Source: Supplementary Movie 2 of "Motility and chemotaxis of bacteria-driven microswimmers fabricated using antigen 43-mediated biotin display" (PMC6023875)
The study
The authors engineer Escherichia coli to display biotin on its surface, using a modified autotransporter (Ag43-BAP), so that the cells bind streptavidin-coated plastic (PMMA) microparticles. They study how these cell-particle complexes ("bacteriabots") swim and respond to chemical gradients.

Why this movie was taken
It is one of a set showing complexes with different numbers and arrangements of attached cells. Here two wild-type (MG1655-derived, flagellated) E. coli are attached to one particle, with their long axes aligned. Cells carry inducible GFP (green); the particle is red fluorescent, nominally 2.2 µm in diameter. Cells and particles had been mixed for 20 min, at a stated ratio of 1:30, in motility buffer. Single panel, dual-colour widefield fluorescence time-lapse, 40x objective. The printed clock runs from 0.0 to 7.4 s over 59 frames, about 0.13 s per frame (the methods state 10 frames per second). Scale bar 4 µm.

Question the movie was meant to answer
How does a particle with two aligned bacteria attached move, if at all, and how do the cells and particle behave relative to each other?

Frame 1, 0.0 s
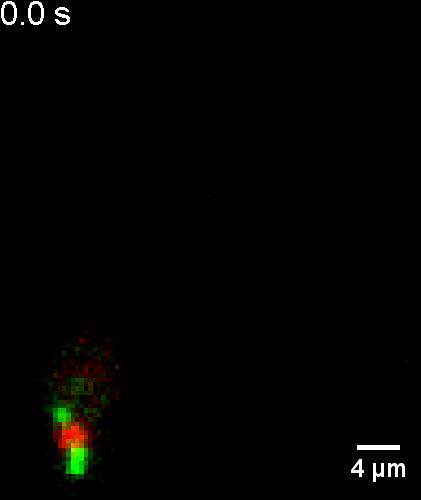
Two flagellated E. coli have been joined to one plastic bead to make a small swimmer. Each cell carries biotin on its outer membrane, displayed by the Ag43 autotransporter, and streptavidin on the bead holds it almost irreversibly. The unlabelled flagella supply the thrust. In free E. coli, proton-driven motors turning counterclockwise gather the several filaments into a bundle and the cell runs; when one or more motors switch to clockwise, the bundle loosens and the cell tumbles. At this scale drag dominates, so the complex moves only while it is pushed, and the bead adds load. Two attached cells can add their thrust, oppose each other, or push off-centre and turn the bead. The movie asks which happens when their long axes line up.

At the start, GFP marks a cell on each of two opposite sides of the bead, roughly on one line through it. One cell shows as a rod about 2.5 µm long; the other looks shorter, probably because it is tilted out of focus or partly hidden by the bead. The line-up does not show which way each cell pushes, and a single frame cannot show whether they are swimming. The faint haze beside them carries signal in both channels, so it could be another bead and cell far out of focus, or an imaging residue; either way I would not count it as part of this swimmer.

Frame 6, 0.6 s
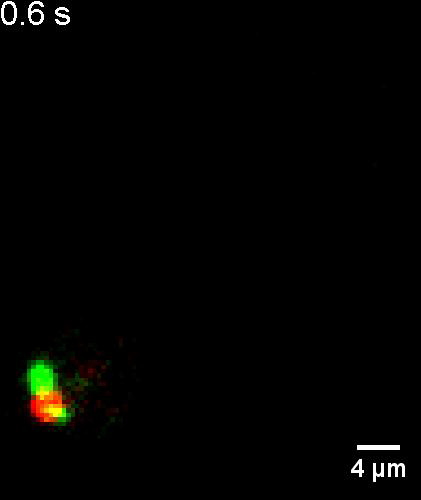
The two cells are actively driving the bead: it travels about 3–4 µm in 0.6 s, while the whole complex turns over. At first the longer cell stays in line behind the bead and the opposite cell swings from side to side, as expected if the body rolls against its rotating flagella. Then both GFP signals collapse onto the bead by 0.5 s, so the long axis is probably pointing nearly along the line of sight. By 0.6 s a bright rod extends from the opposite side, most simply the same long cell after an end-over-end flip, although the overlap hides which cell is which.

Thermal rotation of a body this size should give only some tens of degrees in this time, so the flip probably needs flagellar torque, from off-centre thrust or one cell's motors reversing. Both cells stay attached. The haze does not travel with the complex, so it is a separate object or a residue rather than a third attached cell.

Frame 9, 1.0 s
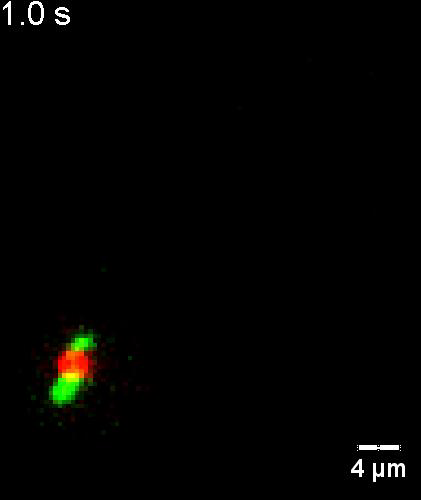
The complex has swung round and set off on a new heading, 70–90° from its first path, now swimming with the longer GFP-marked cell trailing, the bead in the middle and the shorter-looking cell leading. The bead travels about 4–5 µm in 0.4 s, roughly 11 µm/s, too far and too directed for Brownian drift, and somewhat slower than the 20–30 µm/s typical of free E. coli.

If the brighter cell is the same one throughout, it sweeps through roughly 150° around the bead's centre, mostly by 0.9 s. The second cell's signal overlaps the bead midway, so the axis probably tilts out of focus before both cells straighten into one line. Turning and then swimming on a new heading resembles a tumble and run, but off-centre thrust could also turn the complex without any motor reversing.

The aligned cells now move within about 30° of their shared axis. The trailing cell probably pushes; the unlabelled flagella leave open whether the leading cell helps or is simply carried.

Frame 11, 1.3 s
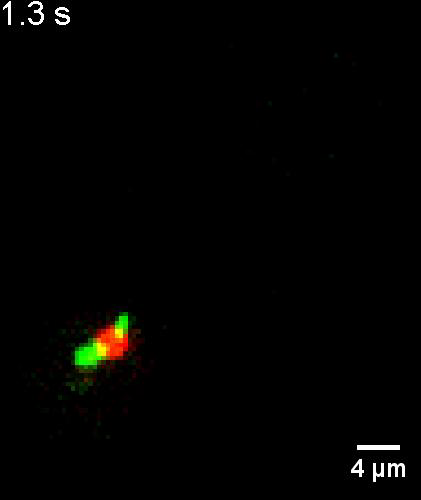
The complex keeps running with the longer cell at the rear, now at about 16 µm/s: the bead covers roughly 2 µm in each of the two frame steps, on a nearly constant heading. That steadiness points to sustained flagellar thrust without another reorienting tumble.

The body wobbles while its path stays straight. The line joining the two cells swings by about 50° across the heading by 1.1 s, then roughly 25–30° back, so the cells match the heading only on average. Probably the body is counter-rotating against its flagella, and slightly off-axis cells trace a cone; frames this sparse cannot give the rate.

The forward cell now sits toward one flank of the bead, at an angle to the rear cell. A rigid body rolling in depth could produce this bend without either cell pivoting on its biotin–streptavidin bonds, though any delay between colour channels could exaggerate it. Both cells remain attached.

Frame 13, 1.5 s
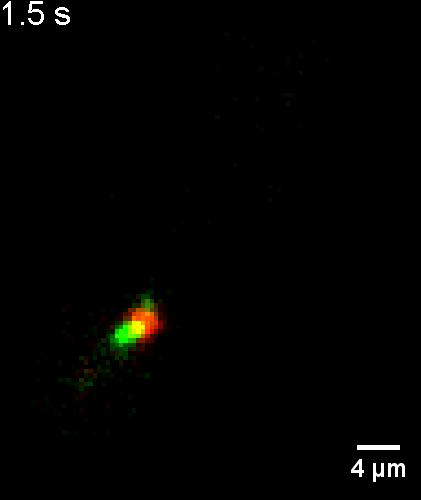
The complex is still running with the brighter cell behind, the bead covering about 3.5 µm at roughly 14 µm/s, close to its previous pace, so thrust is sustained and no tumble interrupts it.

The leading cell changes sides: it lies on one flank of the bead at 1.3 s, angles toward the other at 1.4 s, and returns to the first, much dimmer, at 1.5 s. The rear cell's projected tilt also changes, and its GFP ends up overlapping the bead more. This supports rolling of a bent, rigid body against its flagella, with the leading cell probably moving out of focus. Pivoting of its attachment is not excluded, and the roll could be faster than this sampling shows.

Pushing a bead this size at this speed takes about 0.3 pN, with extra for the cell bodies. Since published thrust estimates for a single E. coli are roughly 0.3–0.6 pN, the rear cell alone might suffice; the leading cell's contribution remains unresolved.

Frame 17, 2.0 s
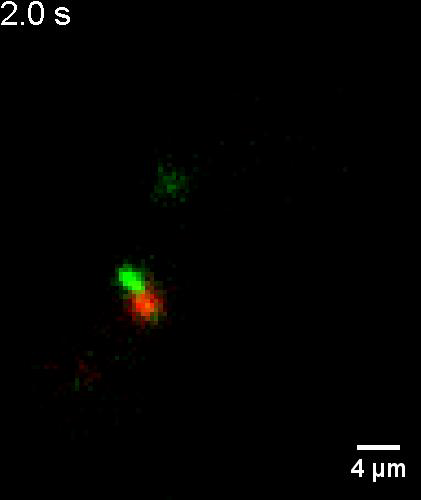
The run ends and the complex turns sharply. The bead slows from about 12 to 7 µm/s as the complex swings through roughly 90°, mostly between 1.7 and 1.9 s, then holds that orientation. The turn far exceeds the roughly 10° expected from thermal rotation, so the flagella must supply torque. A tumble in one or both cells fits the slowing, abrupt turn and new heading; off-centre thrust becoming unbalanced could do the same.

The fainter cell stays roughly opposite the longer one as both sweep around the bead, so the biotin–streptavidin attachments hold the three as one nearly rigid body.

In the last step the bead moves roughly toward the longer cell, which now seems to lead. If this continues, the shorter cell may be pushing, or the longer cell's flagella may be pulling; one step cannot decide.

A faint GFP patch without bead signal brightens about 12 µm away, probably an unattached cell coming into focus.

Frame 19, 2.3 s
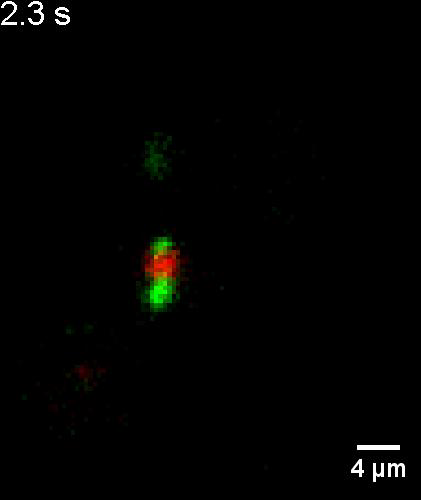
The complex turns over again and goes back to swimming with the longer cell behind. That cell sweeps through roughly 145° around the bead in 0.27 s, almost evenly over the two frame steps, and the shorter cell reappears opposite it, so the attachments still hold the three together as one body. The longer cell's lead at 2.0 s was therefore brief and does not show that it had begun to pull.

In the first step the complex mostly pivots: the bead and longer cell swing about a point between them that shifts only about 0.5 µm. In the second, that point moves about 2 µm while the turning continues, and the bead advances toward the shorter cell. Unbalanced flagellar torque gradually giving way to thrust would fit, perhaps a tumble ending as a bundle re-forms, although steady off-axis pushing could look similar.

The bead-free cell also shifts about 2.4 µm in the second step, so it is probably swimming. Shared flow might contribute to both displacements, but uniform flow would not spin the complex.

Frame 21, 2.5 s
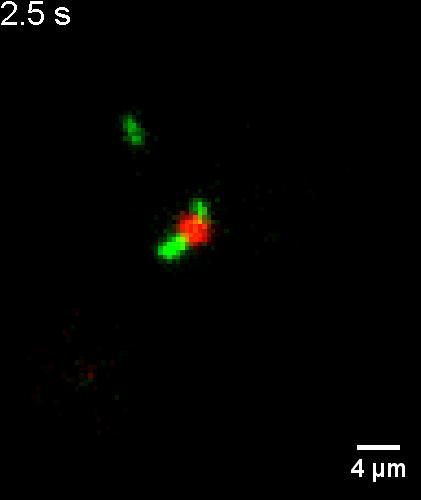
The complex has finished turning and is running again with the longer cell behind. In the first step, that cell swings roughly 45° around the bead; in the second, it barely turns and the complex travels close to the longer cell's axis. The bead advances about 1.9 and then 2.5 µm, roughly 15 then 19 µm/s. Rotation giving way to translation supports a recovering bundle after a tumble, with the rear cell as the main pusher, though the unlabelled flagella leave this indirect.

The leading cell is nearly opposite the rear cell at 2.4 s, then shifts to one flank of the bead, bending the projected line by about 30°. This repeats the earlier wobble, again fitting roll of a bent, rigid body.

The unattached cell comes into sharper focus and moves about 2.5 µm in the second step, on a heading roughly 90° from the complex's. Uniform flow alone therefore cannot explain both displacements, so at least one, and probably both, are swimming.

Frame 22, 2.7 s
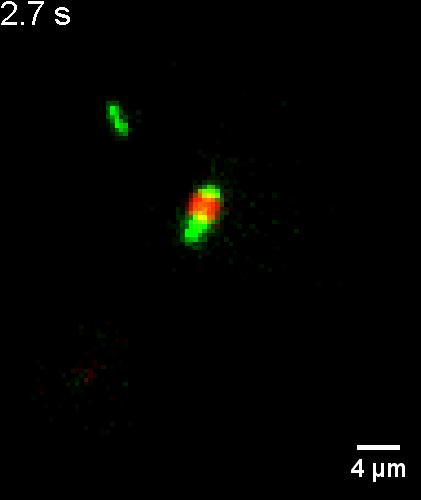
The complex keeps running with the longer cell behind: the bead advances about 2.2 µm in one frame step, roughly 17 µm/s, close to its previous pace, so thrust is sustained after the turn. Its heading now follows the line from the longer cell through the bead, as expected if that cell is the main pusher.

The two cells do not turn together in projection. The rear cell swings about 25–30° around the bead, while the leading cell hardly changes direction, so the earlier 30° bend almost disappears. A rigid body turning only in the image plane would keep its bend, so this again favours roll of a bent body against its flagella, although pivoting at an attachment remains possible. Both cells also overlap the bead more, consistent with a change in tilt.

The unattached cell moves about 1.9 µm on a heading still well away from the complex's. Over this step the loaded pair keeps pace with it, though motion in depth is hidden.

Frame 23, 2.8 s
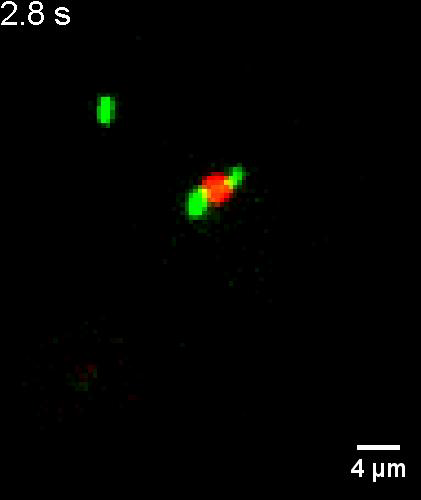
The complex keeps running with the longer cell behind while its body swings. The bead advances about 2 µm, roughly 15 µm/s, so flagellar thrust has barely dropped. Meanwhile both cells turn the same way around the bead, by about 30–35°, and stay nearly opposite each other.

Turning together without bending is what a rigid body held by its biotin–streptavidin attachments should do, unlike the unequal shift in the previous step. The leading cell also projects farther beyond the bead, probably because roll has brought it closer to the focal plane. The path bends less than the body: the line through both cells now lies about 20° off the bead's travel. This could be another swing of the wobble or the start of a turn by off-centre thrust; one step cannot decide, but nothing stalls as in the earlier tumble-like turn.

The unattached cell moves about 1.4 µm, slower than before, and its body rotates about 25°, probably its own wobble or a turn.

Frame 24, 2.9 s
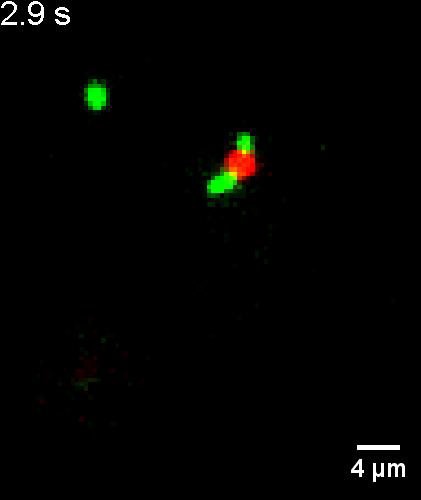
The complex keeps running with the longer cell behind and surges: all three bodies move about 3 µm, with the bead at roughly 24 µm/s, against about 15 in the previous step. The unattached cell barely changes pace (about 1.6 µm), so uneven frame timing is unlikely to explain the gain. Thrust may have risen, or less of the motion is hidden in depth. Dragging the bead this fast takes about 0.5 pN, with the cell bodies extra, near the upper end of published single-cell estimates, so the leading cell may be helping, though one step cannot show it.

The line from rear cell through bead again matches the heading, favouring wobble over a developing turn. The leading cell swings about 45° around the bead and the rear cell only about 10°, restoring a bend of roughly 35°. The rear cell's own long axis tilts the opposite way, which again fits a bent body rolling in depth, though a pivoting attachment remains possible.

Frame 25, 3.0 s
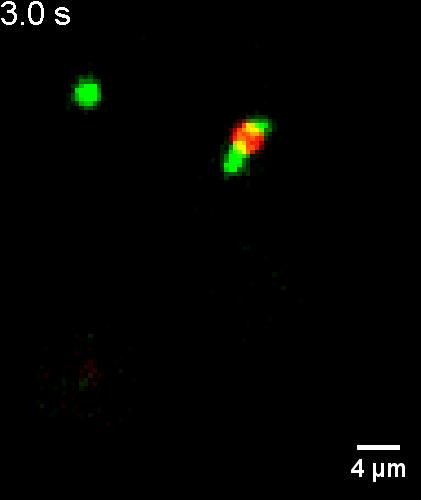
The complex keeps running with the longer cell behind, but last step's surge eases. The bead advances about 2.5 µm, near 20 µm/s, and the cells slightly less, so strong thrust continues without proving that the leading cell adds to it.

The body probably rolls about its own length. The two cells swing in opposite senses around the bead, the leading one by about 30° and the rear one by about 15°, yet the line joining them turns by less than 10°. The bead instead crosses from one side of that line to roughly on it, almost removing the 35° bend. Roll of a bent body against its flagella predicts this and needs no pivoting at either biotin–streptavidin attachment, although pivoting is not excluded. The bead's path also veers about 20° from the rear cell–bead line, so off-centre thrust may be starting a turn, unless this is another wobble.

The unattached cell slows to about 7 µm/s in projection and looks rounder, probably because it is tilting and swimming partly in depth; a tumble is possible.

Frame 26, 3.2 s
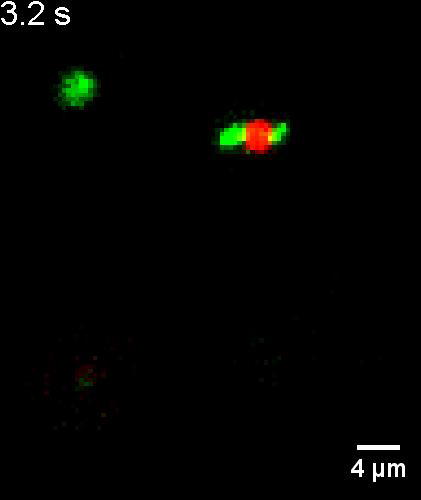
The run breaks into a sharp turn. The bead slows from about 20 to 7–8 µm/s while the complex swings through roughly 50°, several times what thermal rotation should give in one frame step, so the flagella probably supply the torque. The two cells move in nearly opposite directions, each by about 2 µm, while the bead between them shifts only 1 µm; much of the motion has become rotation.

Slowing while turning repeats the event at 1.7–1.9 s and fits a tumble in one or both cells. Off-centre thrust is also plausible: the longer cell's body slants so that a push along it would miss the bead's centre and turn the complex the way it turned. Either favours a real turn over the wobble I allowed for at 3.0 s. Both cells stay attached and roughly opposite.

The unattached cell dims and broadens, so it is probably leaving the focal plane. A much fainter GFP haze, probably a second free cell deeper out of focus, has passed beside the complex since about 2.7 s and recedes the opposite way at roughly 25 µm/s, further evidence that uniform flow is not carrying everything.

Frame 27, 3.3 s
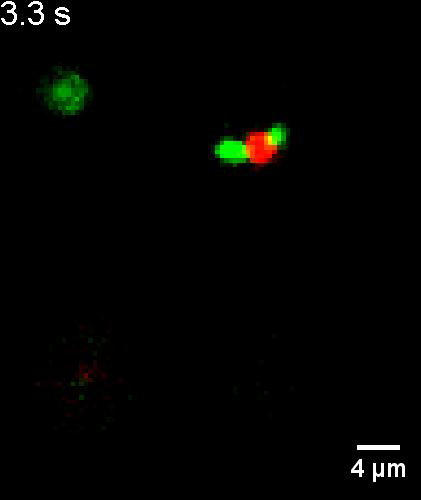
The complex has not yet settled back into a run: it slides sideways, nearly at right angles to the line through its cells. The bead moves about 1.1 µm (roughly 8 µm/s), as slowly as in the last step, and the longer cell about 1.3 µm, while the shorter cell moves only about 0.4 µm. That line swings only about 15°, little more than thermal rotation could give, so the fast turning has eased. The displacement is still about three times the expected thermal drift.

Pushing along the shared axis cannot explain sideways travel. Probably the flagella still push obliquely, as in an unfinished tumble. The unattached cell, increasingly defocused, moves about 65–70° away from the bead's heading, so uniform flow alone cannot explain both motions.

The bend grows from about 10° to 30°, and the longer cell's own axis rotates opposite to the line joining the cells. A bent body rolling in depth fits, though pivoting at an attachment remains possible.

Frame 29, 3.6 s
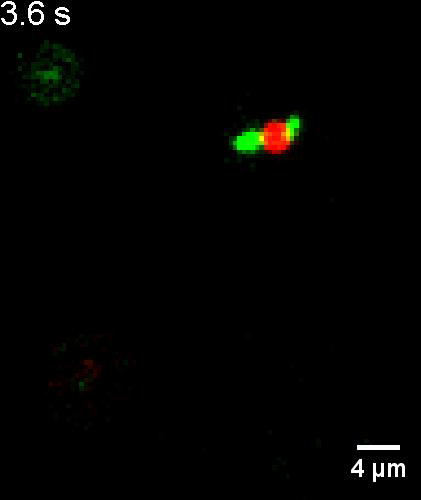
The complex stops sliding sideways and creeps forward again with the longer cell behind, but full thrust has not returned. The bead moves about 1 µm and then 0.7 µm, roughly 8 then 6 µm/s, while its heading comes from about 45° to within about 15° of the line from the longer cell through the bead. Thrust may be realigning while still weak, as in a slow recovery from a tumble, or the cells may be partly opposing each other.

The leading cell flips from one flank of the bead to the other by 3.4 s and back by 3.6 s, about 50° each way, while the rear cell–bead line turns only a few degrees. Roll of a bent body about that line predicts this reversal; flagellar torque could plausibly roll a bead this size a few turns per second, too fast for these frames to time. Because only the leading cell swings, pivoting at its attachment remains a real alternative.

The unattached cell drifts the other way, fainter and ring-like as it moves farther out of focus.

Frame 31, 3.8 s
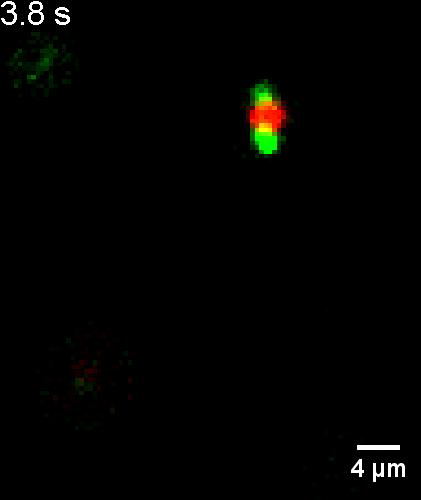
The recovery I suggested at 3.6 s does not lead straight into a run; the complex turns again. The line joining the cells swings about 20° in the first step and 55° in the second, the latter well beyond thermal rotation, so flagellar torque probably drives it. A renewed or unfinished tumble would fit, as would off-centre thrust strengthening before the two cells' pushes are balanced.

The turn pivots near the longer cell, which moves only about 0.6 µm in the second step while the bead moves 1.7 µm and the leading cell about 3 µm. The bead's apparent 13 µm/s is therefore partly swing, not full recovery of forward thrust.

Midway, the cells draw closer in projection (about 4.2 to 3.6 µm) and the bend deepens modestly, from about 20° to 30°; then they separate to about 4 µm and nearly line up. A bent, rigid body tipping in depth could do both without its biotin–streptavidin attachments pivoting, though pivoting remains possible. Both cells stay attached.

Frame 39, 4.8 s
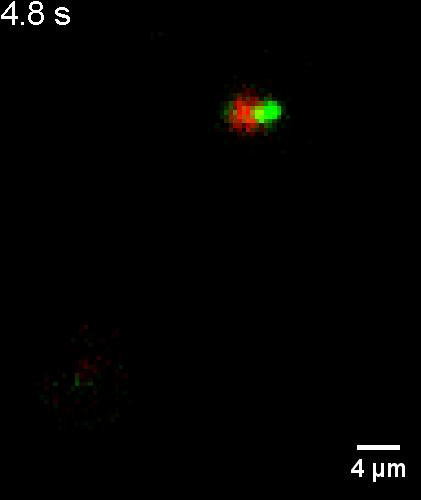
The complex stops making headway across the field and turns over instead, swinging its shared axis into depth. First the turn reverses: from 3.8 to 4.1 s the cell line swings back through about 110° while the bead shifts only about 1 µm and the longer cell broadens out of focus. A constant off-centre push should keep turning the body the same way, so a change in motor state or rotation out of the image plane is more likely.

From 4.2 to 4.4 s GFP largely overlaps the bead, as at 0.5 s, so the cells probably lie nearly along the line of sight. The part still projecting swings by roughly 100° and back, which needs only a small wobble in this pose. By 4.6 s a bright cell extends from the bead with faint GFP opposite it, and this line sweeps on by about 80° by 4.8 s. It is probably the longer cell after a flip driven by flagellar torque, though the overlap hides its identity. The bead has dimmed and blurred while this cell stays sharp, so the complex has tilted and shifted in depth, and some thrust may have gone that way.

In the last step the bead moves about 1 µm, roughly 8 µm/s and roughly away from the bright cell, which suggests pushing from behind is resuming, still weakly in projection. The unattached cell turns back and swims at roughly 12 µm/s before leaving, so nearby cells are still motile.

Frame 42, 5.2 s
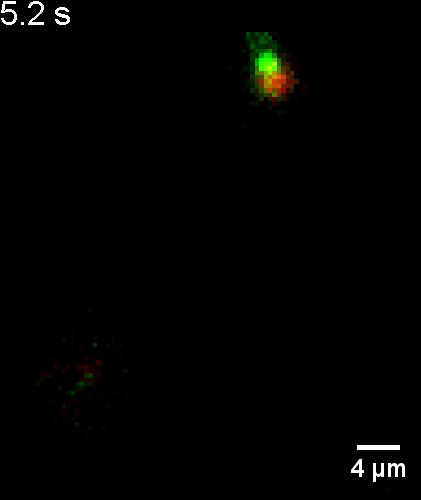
The complex does not resume the push from behind I suggested at 4.8 s; it turns again. First it slides about 1.3 µm sideways (roughly 10 µm/s), nearly at right angles to the line from bead to bright cell. By 5.1 s that line has swung about 65° and the whole complex has moved about 2 µm, now with the bright cell in front. By 5.2 s it swings about another 45°, with the bead circling a nearly stationary bright cell. This far exceeds thermal rotation, so flagellar torque probably drives it: a tumble in one or both cells, or oblique thrust that sometimes shifts and sometimes spins the complex. One step with the bright cell ahead could mean that the hidden cell is pushing, but turning at the same time makes this uncertain.

Dim GFP on the bead's other side fits the second cell still attached but out of focus, with the blurred bead showing the complex remains displaced in depth. The faint GFP extending beyond the bright cell at 5.2 s lies roughly in line with it, so it may be that cell's own tilted, defocused end, although a passing unattached cell is possible.

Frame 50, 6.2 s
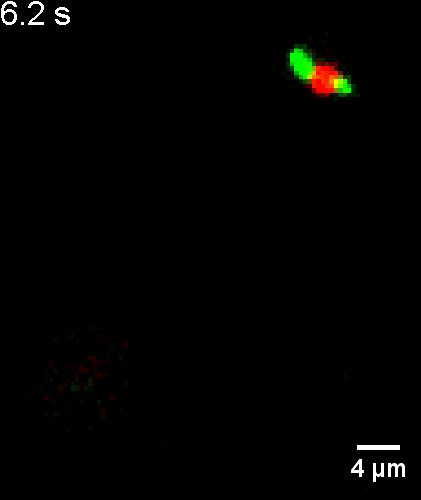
The complex comes out of its turning phase and starts a new run, again with the longer cell behind. At 5.3 s GFP overlaps the bead almost completely, so the axis probably points into depth. By 5.6 s bead and cells are sharp again, with a cell on each opposite side: both have stayed attached, supporting the defocused second cell inferred at 5.2 s.

The bead then barely advances until 5.8 s, followed by about 2.6 µm in 0.26 s (10 µm/s) and 2.0 µm in the last step (about 16 µm/s). That build-up fits a flagellar bundle re-forming after a tumble, although levelling out of depth would also expose more of the speed. The path bends by roughly 40–50° as the cell line turns the same way, so off-centre thrust probably steers this run.

The faint patch seen at 5.2 s is gone, and similar haze briefly trails the rear cell at 5.7 s, again in line with it. That favours the cell's own defocused end over a separate cell.

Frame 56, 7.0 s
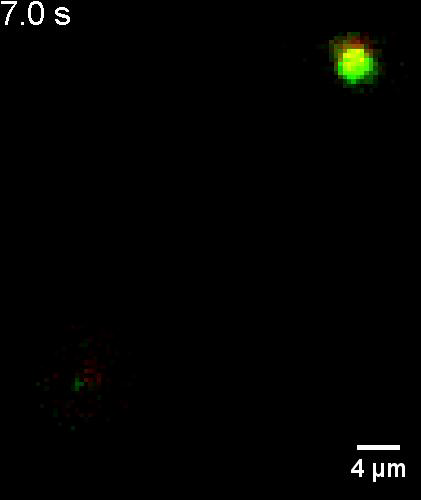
The run breaks down after one more push of about 1.4 µm (10 µm/s), and the complex turns over again, swinging its shared axis into depth. By 6.5 s GFP covers the bead, which has almost stopped in projection; by 6.6 s a bright cell extends from the bead about 75° away from where the rear cell last showed. A tumble or off-centre thrust would both fit, and the overlap hides which cell this is.

The bead then moves about 1.0 and 1.6 µm, roughly away from that cell (up to 12 µm/s), as if pushed from behind, but stalls by 6.9 s. By 7.0 s GFP overlaps it again. The bead dims and blurs while the cell stays fairly sharp until then, so the complex is probably tilted and some thrust may go into depth rather than being lost.

Faint GFP beyond the bead at 6.6–6.7 s suggests the second cell remains attached, defocused. The haze trailing the bright cell at 6.6 s spans about 3 µm, rather long for its own blurred end, so motion during exposure or a passing cell is possible.

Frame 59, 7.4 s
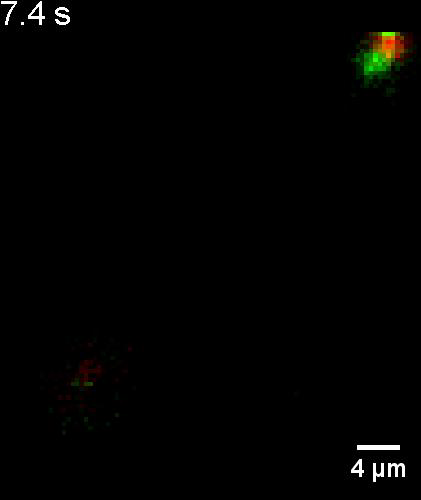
The complex tips back out of depth and moves off again, first with a push from behind and then obliquely. By 7.1 s the bright cell projects beyond the bead once more, trailing faint GFP like that at 6.6 s. By 7.2 s bead and cell have moved about 1.6 µm (13 µm/s) nearly along the line from the cell through the bead, although the field edge clips the bead. In the last step the cell shifts about 2 µm (15 µm/s), mostly sideways to that line, which turns by about 20°. Such speed needs flagellar thrust, in the last step probably off-axis or combined with turning in depth.

The bead sharpens while the bright cell dims and broadens, as expected if the body tips through the focal plane. GFP also reappears on the bead's opposite side, supporting the second cell remaining attached through the flips.

So the movie answers its question in outline: two aligned cells propel the bead, mostly with the longer cell behind, in short runs broken by wobbling, sideways slides and sharp turns. Whether those turns are tumbles or unbalanced thrust, and how much the second cell contributes, remains unresolved without labelled flagella.

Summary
Two flagellated E. coli, held to a streptavidin bead by surface biotin, convert motor rotation into propulsion. Drag stops motion almost instantly, so sustained travel needs continuous thrust. The complex first moves and turns over (0–0.6 s), then runs with the longer cell behind (about 0.8–1.6 s). It turns sharply (1.7–2.3 s), runs again at roughly 15–25 µm/s (2.4–3.0 s), then slows, slides sideways, turns one way and swings back (3.2–4.1 s). Later it repeatedly tips into depth, with one shorter run at about 5.8–6.2 s. Net displacement is about 47 µm in 7.4 s: roughly 32 µm by 3.0 s, but only 16 µm afterwards in projection. Thermal drift would give only a few micrometres. An unattached cell moves a different way at 2.3–3.8 s, and a fainter haze, probably a second free cell, passes in nearly the opposite direction, so uniform flow alone cannot explain the motion. A faint two-channel haze near the start stays fixed throughout, possibly another bead and cell stuck out of focus. The attachments apparently survive every turn, although overlap and defocus sometimes hide one cell.

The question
Partly answered. The movie clearly shows that a bead carrying two roughly aligned cells swims, in short directed runs broken by wobbling, sideways slides and reorientations. The cells usually sit on opposite sides of the bead, the longer one trailing during identifiable runs (1.0–1.5, 2.4–3.0 and 5.8–6.2 s; 2.9 s shows it well). All three mostly turn as one body, but the angle between the cells varies in projection, commonly up to about 30°, so their alignment is only approximate. Unlabelled flagella hide how thrust is shared and why turns occur, and overlaps (0.5, 4.2–4.4, 5.3, 6.5 and 7.0 s) interrupt cell identity. One complex without single-cell controls cannot show what alignment contributes.

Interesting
1. The longer cell trails in each identifiable run; a bright cell leads only briefly, while the complex is turning (about 2.0 and 5.1 s). The longer cell may supply most of the thrust, while the other contributes little or pulls. Moderately confident of the pattern, less of the cause. Label the filaments, or attach one motile and one motor-paralysed (ΔmotA) cell.

2. The leading cell flips between the bead's flanks (3.3–3.6 s) while the rear cell–bead line barely turns. A bent, rigid body rolling against its flagella is likely, and a model of similar swimmers treats strongly bound cells as fixed (PMC5604384), but a pivoting attachment remains possible. Fast three-dimensional imaging of a bead with a surface mark would show whether bead and cells roll together.

3. Progress drops after about 3.0 s as turning becomes prominent: projected path speed falls from about 13 to 8 µm/s, and the path becomes less straight. Turns could be tumbles or unbalanced thrust, although the reversal at 3.8–4.1 s is hard to explain by constant imbalance in the image plane alone. Depth motion or chance could explain the drop. Low confidence in a real change. Compare many complexes made with wild-type and smooth-swimming ΔcheY cells, tracked in three dimensions: turns persisting in ΔcheY would implicate geometry.

